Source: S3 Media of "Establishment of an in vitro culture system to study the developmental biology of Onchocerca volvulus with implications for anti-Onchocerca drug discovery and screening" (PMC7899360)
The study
The authors collect infective third-stage larvae of the parasitic nematode O. volvulus from blackflies, culture them in different media and sera, with or without mammalian feeder cells, and follow survival, motility, moulting, growth and adult behaviour under an inverted microscope.

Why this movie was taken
It documents adult worms and their surroundings at day 205 of culture. Single panel, transmitted light, no fluorescent marker reported; the pink-magenta colour is not a reporter. The caption does not name the culture condition; from the text it is most likely DMEM with 10% serum (calf or fetal bovine) over monkey kidney LLC-MK2 feeder cells, but this is not certain. The authors call the material they saw around some worms "particulate matter"; its composition was not determined. Frame interval, magnification and scale are not given, and no clock or scale bar is visible in the first and last frames.

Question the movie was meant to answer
At this age in culture, how are the worms and the material around them arranged, and do the worms move?

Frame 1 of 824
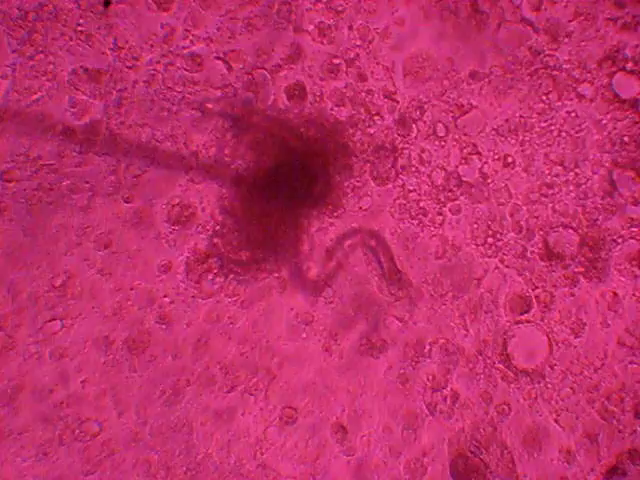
Adult *Onchocerca volvulus*, raised from infective larvae, are being kept alive outside a human host, probably above a layer of monkey kidney feeder cells that supply factors serum alone may not. A filarial worm is a pressurised tube: a tough, flexible cuticle encloses fluid, gut and reproductive organs, and longitudinal muscles working against that pressure can only bend the body, so alternating contraction makes waves. In people, adults live in fibrous nodules, where females lie coiled and males can move between nodules. The movie asks whether worms of this age still drive such bending, and how they sit within the material around them.

At day 205, a slender worm end emerges from a dense, light-blocking clump and is thrown into an S-shaped bend, with its body wall visible as paired edges. A straighter, out-of-focus strand enters the clump from the opposite side; it could be the same worm or a second one, because the clump hides any connection. The clump may combine cell debris, secreted or shed worm products and serum precipitate, but its composition is unknown. Around it, many cells are rounded, granular or vacuole-like, suggesting an ageing, partly degenerating feeder layer. The bend is compatible with active muscle, but a dead worm can also lie curved, so viability awaits movement.

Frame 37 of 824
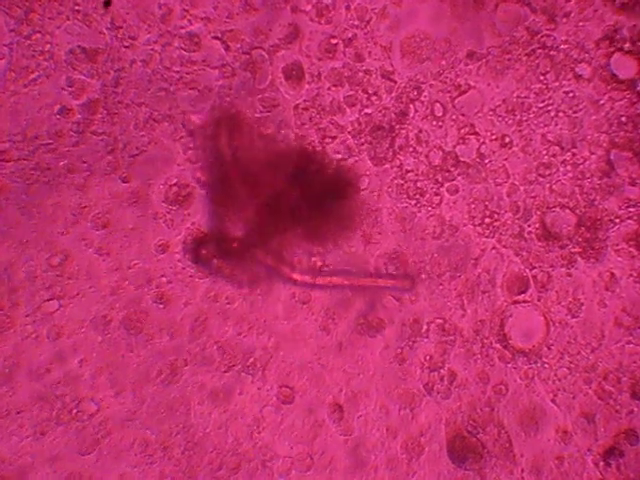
The worm is alive: its muscles bend and reposition the body while the surrounding cells keep their places relative to one another. The whole field shifts together by only about one and a half body widths, so drifting medium or a moved dish cannot explain the motion. After little initial change, the free end loses its S-bend and extends almost straight, its tip staying in nearly the same area, while a tight bend forms at the clump's edge. Probably the muscles on the inside of each old curve relaxed as opposing muscles shortened, with internal pressure stiffening the straightened tube.

Meanwhile, the opposite strand swings steeply and its exposed length shrinks until it lies against the clump, by folding, being drawn in or tilting out of focus. The two parts now converge at the tight bend, which favours one continuous worm, though two entangled worms remain possible. The clump turns and changes shape with them, so the material is deformable and mechanically attached to or caught around the body, rather than fixed to the cell layer.

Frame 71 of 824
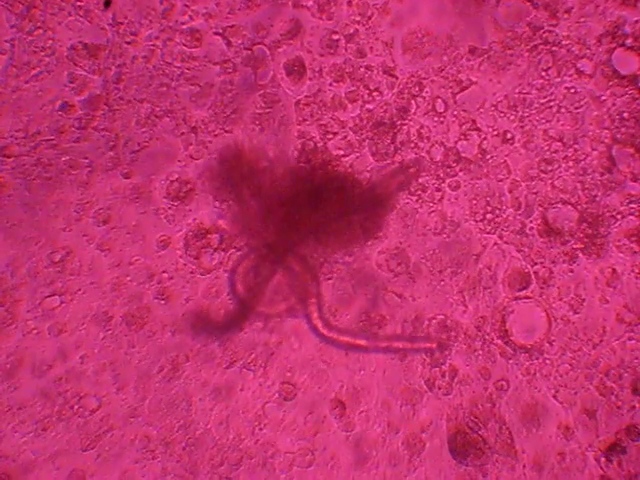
The muscles keep reshaping the body, now paying out length from the clump instead of only straightening the free end. That end first curls slightly upward near its tip, then a bend forms close to the clump and the whole segment swings away from it, exposing more body. A bend that changes place while the tip stays extended suggests separately controlled muscle regions, though a complete travelling wave is not shown.

The tight bend beside the clump opens into overlapping loops, and a blurred, hooked segment swings outward on the other side. Another projection appears at the clump's far edge; it may be worm body or a drawn-out tuft of material. With possibly three protruding parts, my earlier preference for one continuous worm is weaker: two entangled worms fit at least as well. The clump shifts and spreads sideways as the loops open, while nearby cells stay put, so worm movement is probably dragging this loosely held material.

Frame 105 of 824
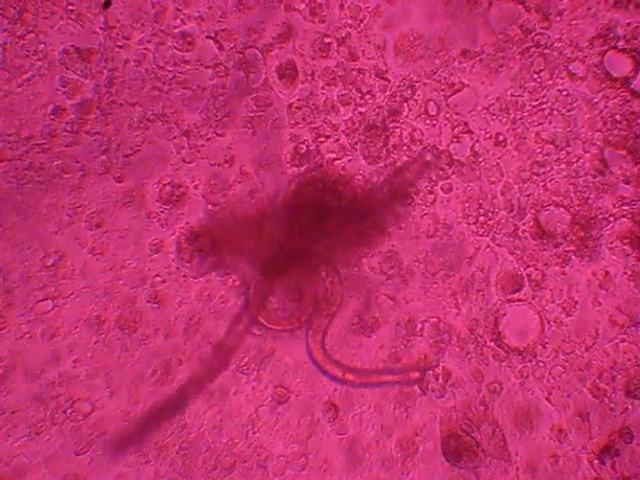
The worm muscles now drive a long reach on one side while holding a coil at the clump. The hooked segment unbends and lengthens outward first, roughly doubling its visible length, then swings away from the clump as a nearly straight rod. A pressurised worm can stretch only slightly, so the gain probably comes from unhooking, sliding out of the clump and, since this part is out of focus, changing tilt. On the other side, the sharply focused end lifts its tip and lowers it again, while its bend deepens and a counter-bend forms near the coil.

The clump's near lobe stays put during the reach, then turns in the same direction as the swinging strand, supporting mechanical coupling between worm and material. The far projection lengthens too and looks partly tubular, so it is probably coated worm body rather than only a tuft. Both ends move at once, but the coil and clump still hide whether they belong to one worm or two.

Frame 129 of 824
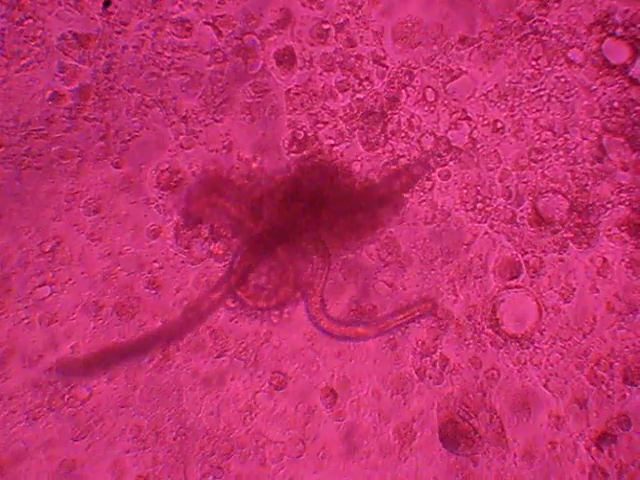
The worm muscles now mainly bend length already exposed rather than pay out more. The free end goes first, lifting its tip toward the clump in a quick flick that blurs the body, then nearly holding its new shape. The long strand responds later and more slowly, sweeping toward the clump's near lobe and changing from an almost straight rod to a shallow arc of similar visible length. This exceeds a slight shared drift of the whole field. The different timing fits local muscle control within one worm or two independent animals.

The near lobe moves in the strand's direction, while the far projection stays close to the same cells, so the clump deforms rather than turning rigidly. Small rounded granules become visible under the lobe and along the coil, probably sticky debris or vesicles brought into view as these parts tilt. The far projection now tapers into beaded material without moving independently, so my identification of it as worm body is less secure.

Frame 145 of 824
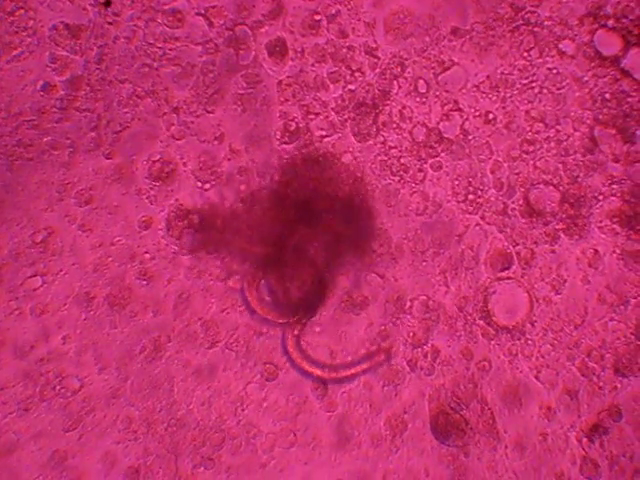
The worm muscles now fold the long reach back into a compact tangle. The far projection goes first, drawing in to a blunt edge and leaving no visible trail on the cells, so it was held by the clump rather than stuck to the feeder layer. Worm body inside probably pulled it in, though whether it was body or material is still unclear. The long strand then sweeps across the coil, its exposed length shrinking until it merges with a dark lobe there. Because it is blurred while the coil is sharper, it probably crosses at another height, and folding plus tilt explain the lost length.

The free end keeps its hook while shifting away from the clump as the bend becomes rounder, so the adjoining body is probably carrying it. A sharp arc of worm now shows at the coil's edge and meets the base of this end; they may be continuous, but the overlap hides the join. Meanwhile, the near lobe narrows and extends outward, showing that moving bodies keep remoulding the clump.

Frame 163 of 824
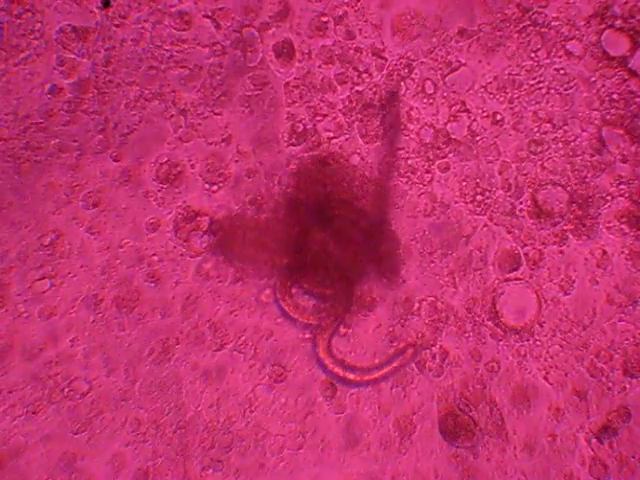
The worm muscles reverse the folding and quickly send a thick, out-of-focus strand out of the clump on the side away from the free end. It lengthens early, then mostly holds its reach while becoming more upright. Fast deployment followed by a held posture fits a bend opening inside the clump and then being braced by muscle tone, although tilting could add apparent length. As it emerges, the dark lobe over the coil thins, so this may be the long strand that folded there, now redirected. Faint curved bands inside the clump suggest further loops.

The coil and free end shift together, beyond the small shared drift of the cells, while the hook largely keeps its shape. They are probably carried by movement at their base. The near lobe withdraws, leaving a rounded granular cell in place; this cell probably exaggerated the lobe's outward extension in my previous note. One worm or two remains unresolved.

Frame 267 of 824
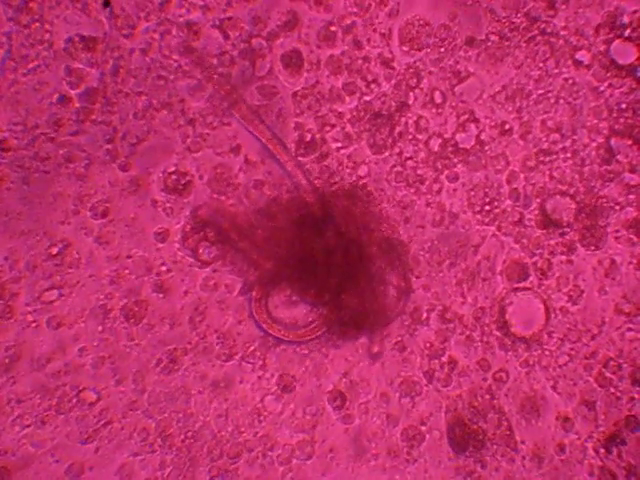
The worm muscles now do opposite things at the two exposed ends, then flip both together. The long strand swings quickly across the clump and reaches farther than before, then sweeps on slowly as its blurred outline resolves into paired edges and a rounded tip. It has probably sunk toward the cell layer, confirming it as a true worm end. Meanwhile the free end tightens its hook steadily, probably by sustained shortening of muscles along the inner curve.

In one brief step the hook then rolls up beside the clump, losing focus but keeping its curve as a blurred arc on the clump's flank. The long strand swings back toward upright and blurs in the same step. The hook has therefore probably been lifted and tilted rather than pulled inside, and both ends may be answering one twist hidden in the clump. The original coil persists separately on the near side and becomes more exposed as the clump turns and spreads toward the flipped hook, so material follows the body. A refocus of the whole field begins only after this step, so it cannot explain it. A small narrow projection also appears beneath the clump.

Only two definite tips have shown together, so one worm would suffice, though two entangled worms with hidden ends remain possible.

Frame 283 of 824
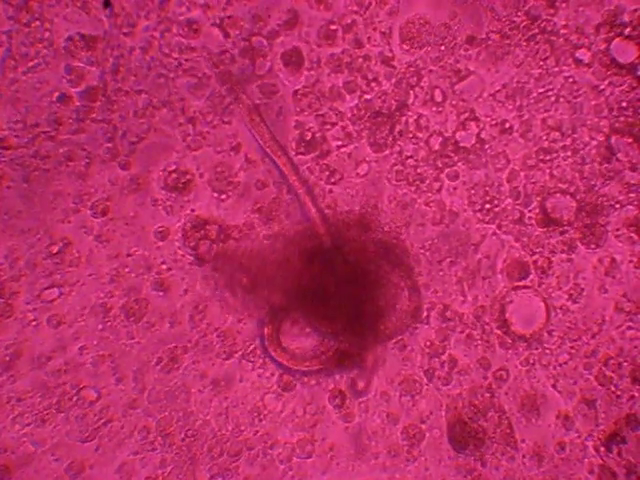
The worm muscles now shift the whole tangle rather than mainly bending one exposed end. The coil and most of the clump move together away from the long strand's tip by about two body widths, slowly at first and then in a quicker step, while the nearby cells hold their places apart from slight shared drift. The coil stays looped and opens only a little, so muscle tone probably holds its shape while a bend hidden inside the clump displaces it. The long strand swings more upright and keeps a similar exposed length, so it is largely repositioned with its base rather than paid out. The whole field is being refocused here, so sharper or softer body edges cannot show which parts changed height.

The near lobe pulls back and leaves rounded granular cells behind, so it was only loosely attached to them. The hooked end still shows as a blurred arc on the clump's far flank. The small, narrow projection beneath the clump lengthens somewhat beyond the clump's own movement, and because the hooked end is accounted for, it is unlikely to be that end's tip. It could be attached material, a small body loop or a second worm's tip, so worm number stays open.

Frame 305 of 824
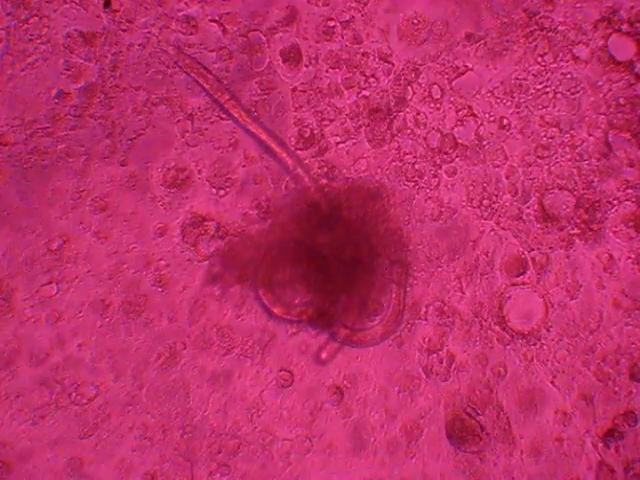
The worm muscles bring the tangle back toward the long strand's tip, reversing its last displacement. After a slow start, the coil and clump core move steadily while nearby cells stay put, until the core regains almost the place it held before that displacement. The strand swings away from upright with its exposed length nearly unchanged, so it is mostly being carried and rotated from its base. Such back-and-forth shifts fit alternating contraction in a body with little firm hold on the cells, so this cycle yields almost no net travel.

As the clump core advances, its lobe lags and swivels, and begins to veil the original coil. On the opposite flank, the blurred arc resolves into a broad curve with paired walls and a faint blunt end. It is continuous through the frames with the end that rolled up beside the clump, so this is the hooked worm end, still curled, rather than a newly opened loop. Part of its sharpening comes from the field returning to focus, so the movie does not show how much the end sank.

The small projection swings beneath the hook as a rounded finger narrower than the body. It is not the hooked end's tip, and could be attached material or another part of a worm. Hidden joins still allow two worms.

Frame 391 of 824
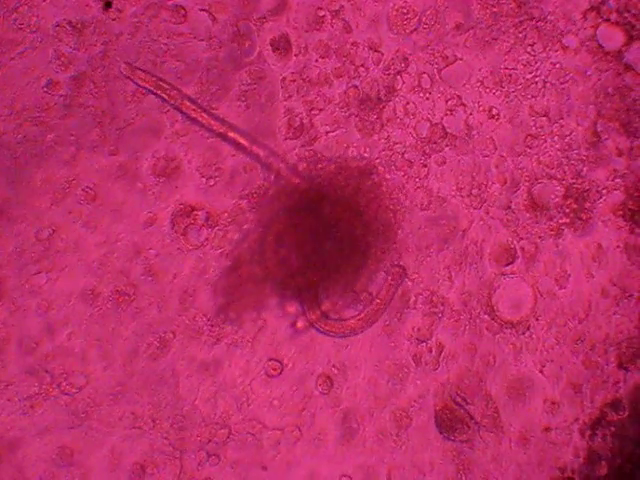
The worm muscles now turn the tangle while opening its exposed hook. The long strand swings farther from upright early in the interval, then nearly holds that posture. Its length barely changes while its tip sharpens; it may have settled toward the focal plane as it was carried at its base, although a slight further refocus of the field contributes. The near lobe turns in the same sense and keeps swivelling after the strand slows, as expected for soft material pulled by a body inside it. It now covers the original coil, which has not necessarily unfolded.

The hooked end on the opposite flank pulls clear of the clump and straightens gradually, probably as its inner-curve muscles relax. Its blunt, closed tip now stands free, confirming that the broad curve seen beside the coil was this end. The small finger shrinks among rounded granules near the hook's base, so it is more likely attached material than a tip. With two secure tips, one worm is again sufficient, though two remain possible.

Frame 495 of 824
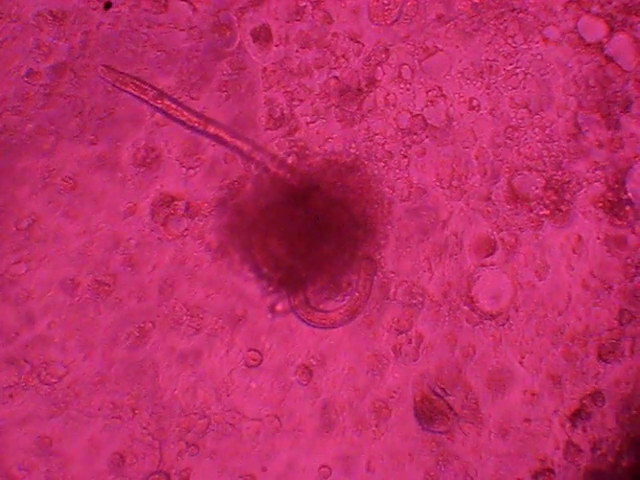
The worm now mostly holds its posture at both ends while body hidden in the clump probably keeps working. Early on, the hooked end curls back, its blunt tip returning to the clump's edge. It then stays a tight U, as expected if inner-curve muscles shorten again and hold tension. The long strand swings slightly farther from upright in the same early phase, then stays nearly straight with little change in length; the sideways shift that also carries the feeder cells is a field displacement, not crawling.

The near lobe keeps moving after both ends settle. It swivels toward the long strand, against that strand's small swing, and is drawn into a broader, rounder clump. The strand is therefore not simply dragging it, so a concealed loop is a likelier driver, though slow recoil of soft material could contribute.

The small finger stays beside the hook's base without bending independently, further weakening its identification as a tip. Worm number remains unresolved.

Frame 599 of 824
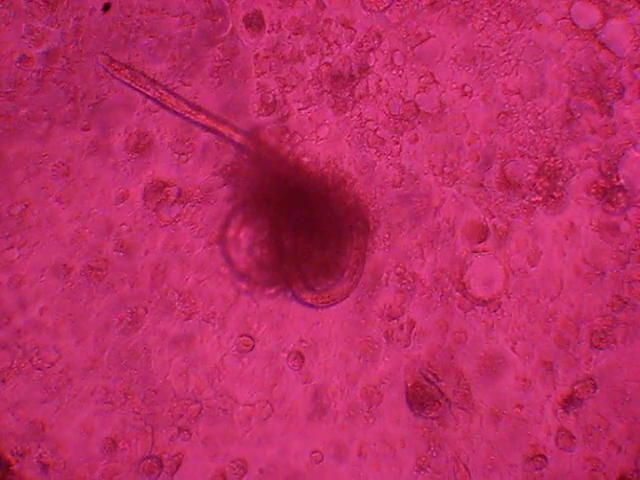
A bend inside the clump now opens outward while both worm ends stay braced. The original coil reappears on the near side: its outer wall bulges slightly early on, then nearly holds position, and its interior keeps clearing as material shifts toward the long strand. This supports the hidden loop I proposed as the driver, although much of the coil's appearance is uncovering rather than unfolding.

The clump stretches along the long strand's base, hiding about a fifth of its exposed length. The strand's tip barely moves relative to the feeder cells, so material has mostly spread over the body rather than the body being pulled in. This fits a loose coat that can slide along the cuticle, perhaps carried by a concealed segment.

The hooked end remains a tight U, but its outer arm runs farther along the clump's edge and its tip is now hidden. The small finger disappears among granules as the coil emerges, so it was probably attached material rather than a worm tip. One worm remains sufficient, though hidden joins still leave two possible.

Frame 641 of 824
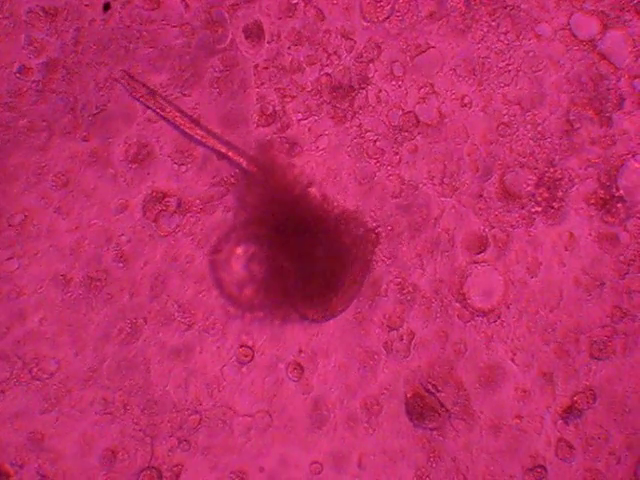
The worm's concealed muscles now draw the whole tangle slowly away from the long strand's tip, beyond a small shared drift of the feeder cells. The coil moves in that direction and later pushes sideways, away from the hooked end, while its broad curve is kept. The base of the strand follows and its tip is drawn after it, mostly late in the interval. The strand stays nearly straight and its exposed length falls only slightly, so it is probably towed by a shifting bend inside the clump rather than folded. The coat travels with the strand for the most part here, so it grips the body more than the sliding in my last note implied.

The hooked end stays near the same place and keeps its rounded outer curve, but its walls and inner arm fade as dark material spreads over it. That is covering, possibly with a change in height, rather than uncoiling. The join between hook and coil is now better hidden, so worm number remains unresolved.

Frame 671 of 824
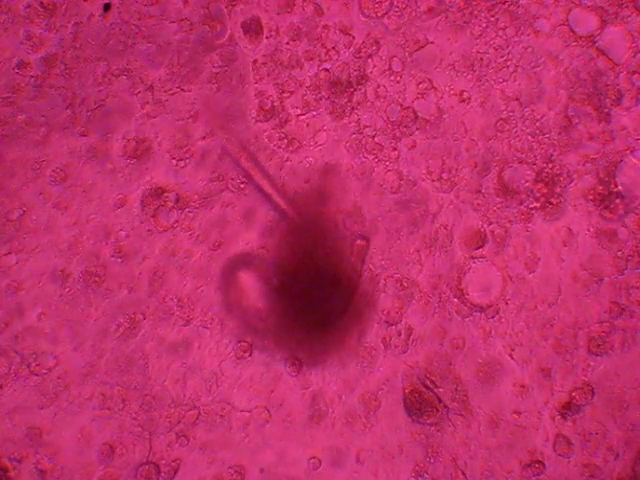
The worm muscles first make the tangle creep, then abruptly pull it farther away from the long strand's tip. During most of the interval the clump moves little more than one body width while the strand swings slightly toward upright; it then covers about two more body widths in the last few frames, still gaining speed. The feeder cells barely shift and stay sharp, so neither field drift nor refocusing explains the jump, and intermediate positions show a true acceleration. The strand's base moves back and its tip fades out of focus, so its shorter appearance probably combines withdrawal with upward tilt. A hidden bend tightening quickly inside the clump could do both.

The coil narrows and its wall blurs, so it is probably tilting out of plane, perhaps with some tightening. Meanwhile the hooked end's blunt tip, which began to emerge before the jump, stands clear on the clump's far edge. That supports covering rather than uncoiling in the earlier frames. Its outer curve is now veiled by displaced material, which still follows the body. With two secure tips, one worm remains sufficient.

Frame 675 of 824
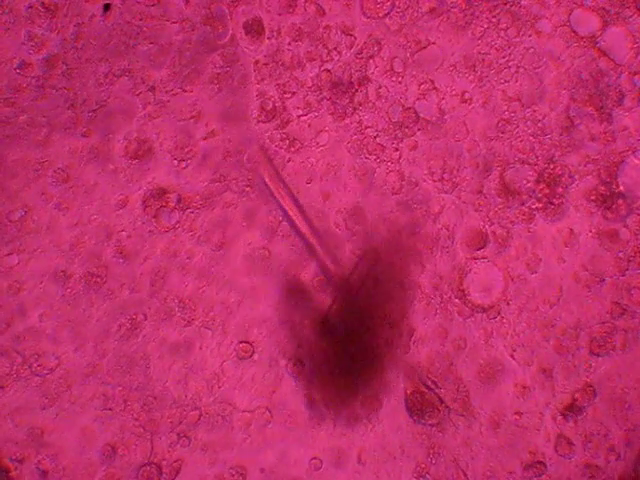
The worm muscles carry the abrupt pull into a fast shift of the whole tangle. The clump first moves away from the long strand's tip while the coil narrows, then the shift totals several body widths as the coil collapses into a dark lobe. A hidden bend is probably tightening and rolling the coil edge-on, since folding alone would less easily explain its blur. The feeder cells stay put.

The strand follows, swinging more upright, and its exposed length increases again. This favours tilt and covering by the coat over lasting withdrawal in my last note.

The hooked end's tip disappears early as material sweeps over it. A straight, paired-edge segment then shows through the clump beside the strand's base, with its far end near the tip's former place. It is probably that end, veiled and reoriented, though another body segment is possible. Worm number remains unresolved.

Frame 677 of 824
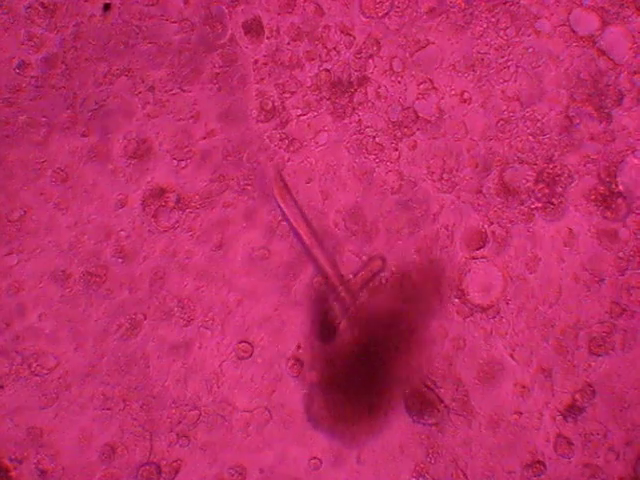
The worm muscles continue the fast pull, mostly in one quick step, and uncover the end that was veiled. The clump and the long strand shift together away from the strand's tip and slightly sideways. Rounded cells stay put at the trailing edge as the clump uncovers them, while its leading side begins to veil a larger cell. The strand keeps nearly the same slope and is probably towed again by hidden bends.

The straight segment I saw through the clump now stands clear, with paired walls and a blunt, closed tip, which strongly supports it being the hooked end. It lies at a shallower angle than before, so this end has probably been rotated as well as stripped of loose coat. The strand's walls continue past it into the clump, so the two bodies probably cross rather than join there. A dark patch on the strand's other side is probably a bend of the body seen edge-on. Both ends look sharper, while the clump behind stays blurred, suggesting that they have moved closer to the cell layer. One folded worm could bring both tips together, but two remain possible.

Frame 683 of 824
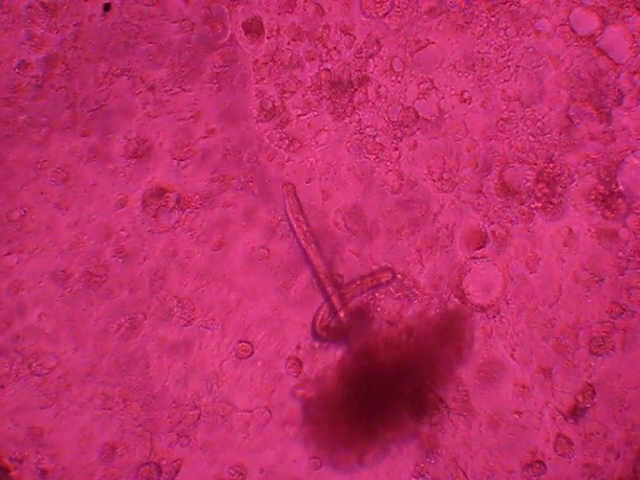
The worm's pull slows and ends with its bent body uncovered close to the cell layer. The clump turns and shifts farther from the long strand's tip, quickly at first, then hardly at all, while the feeder cells stay put and the large cell becomes veiled. The strand follows its base, stands more upright and sharpens to a rounded tip. It probably settles as hidden bends release their tilt.

The hooked end emerges farther, and its blunt arm now visibly crosses the strand, curves round its base and turns back toward the clump. The dark patch beside the strand in my last note was therefore probably this bend seen tilted or under coat, and the end was still hooked rather than straight. Granules lie between its tip and the receding clump, perhaps coat being stripped or pulled thin. The return arm meets the strand at the clump's edge, where one worm could be tightly looped, but the join remains hidden.

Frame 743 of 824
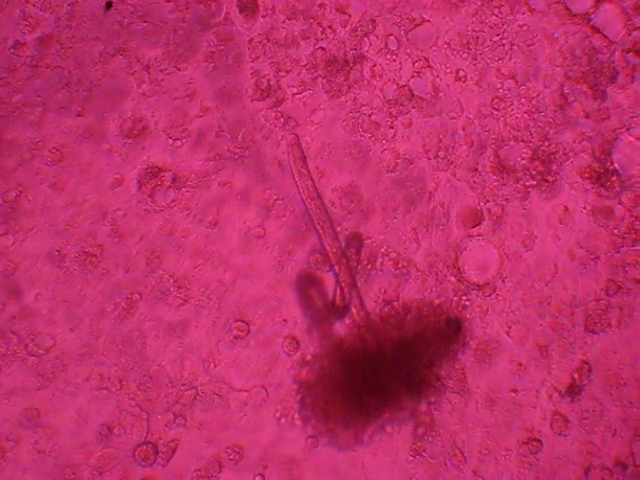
The worm muscles swing a hidden bend across the long strand, from one side to the other. A blurred loop first emerges from the clump on the hooked end's side, holds there, then narrows against the strand. A dark, edge-on segment soon shows on the opposite side and opens into a loop, so it is probably the same bend rolling over, although a second bend could emerge there. The hooked end's arm swings nearly parallel to the strand in the same late phase, which suggests that hook and loop are neighbouring parts of one body under a shared twist.

The strand slides forward earlier, beyond the shared field drift, then mostly holds while the loop crosses. The clump barely travels and withdraws from the strand's base, adding exposed length.

The granules stay on the cell layer after the hooked tip leaves, so they were probably deposited or already there, rather than coat still attached to the worm as I suggested. The strand's join remains hidden.

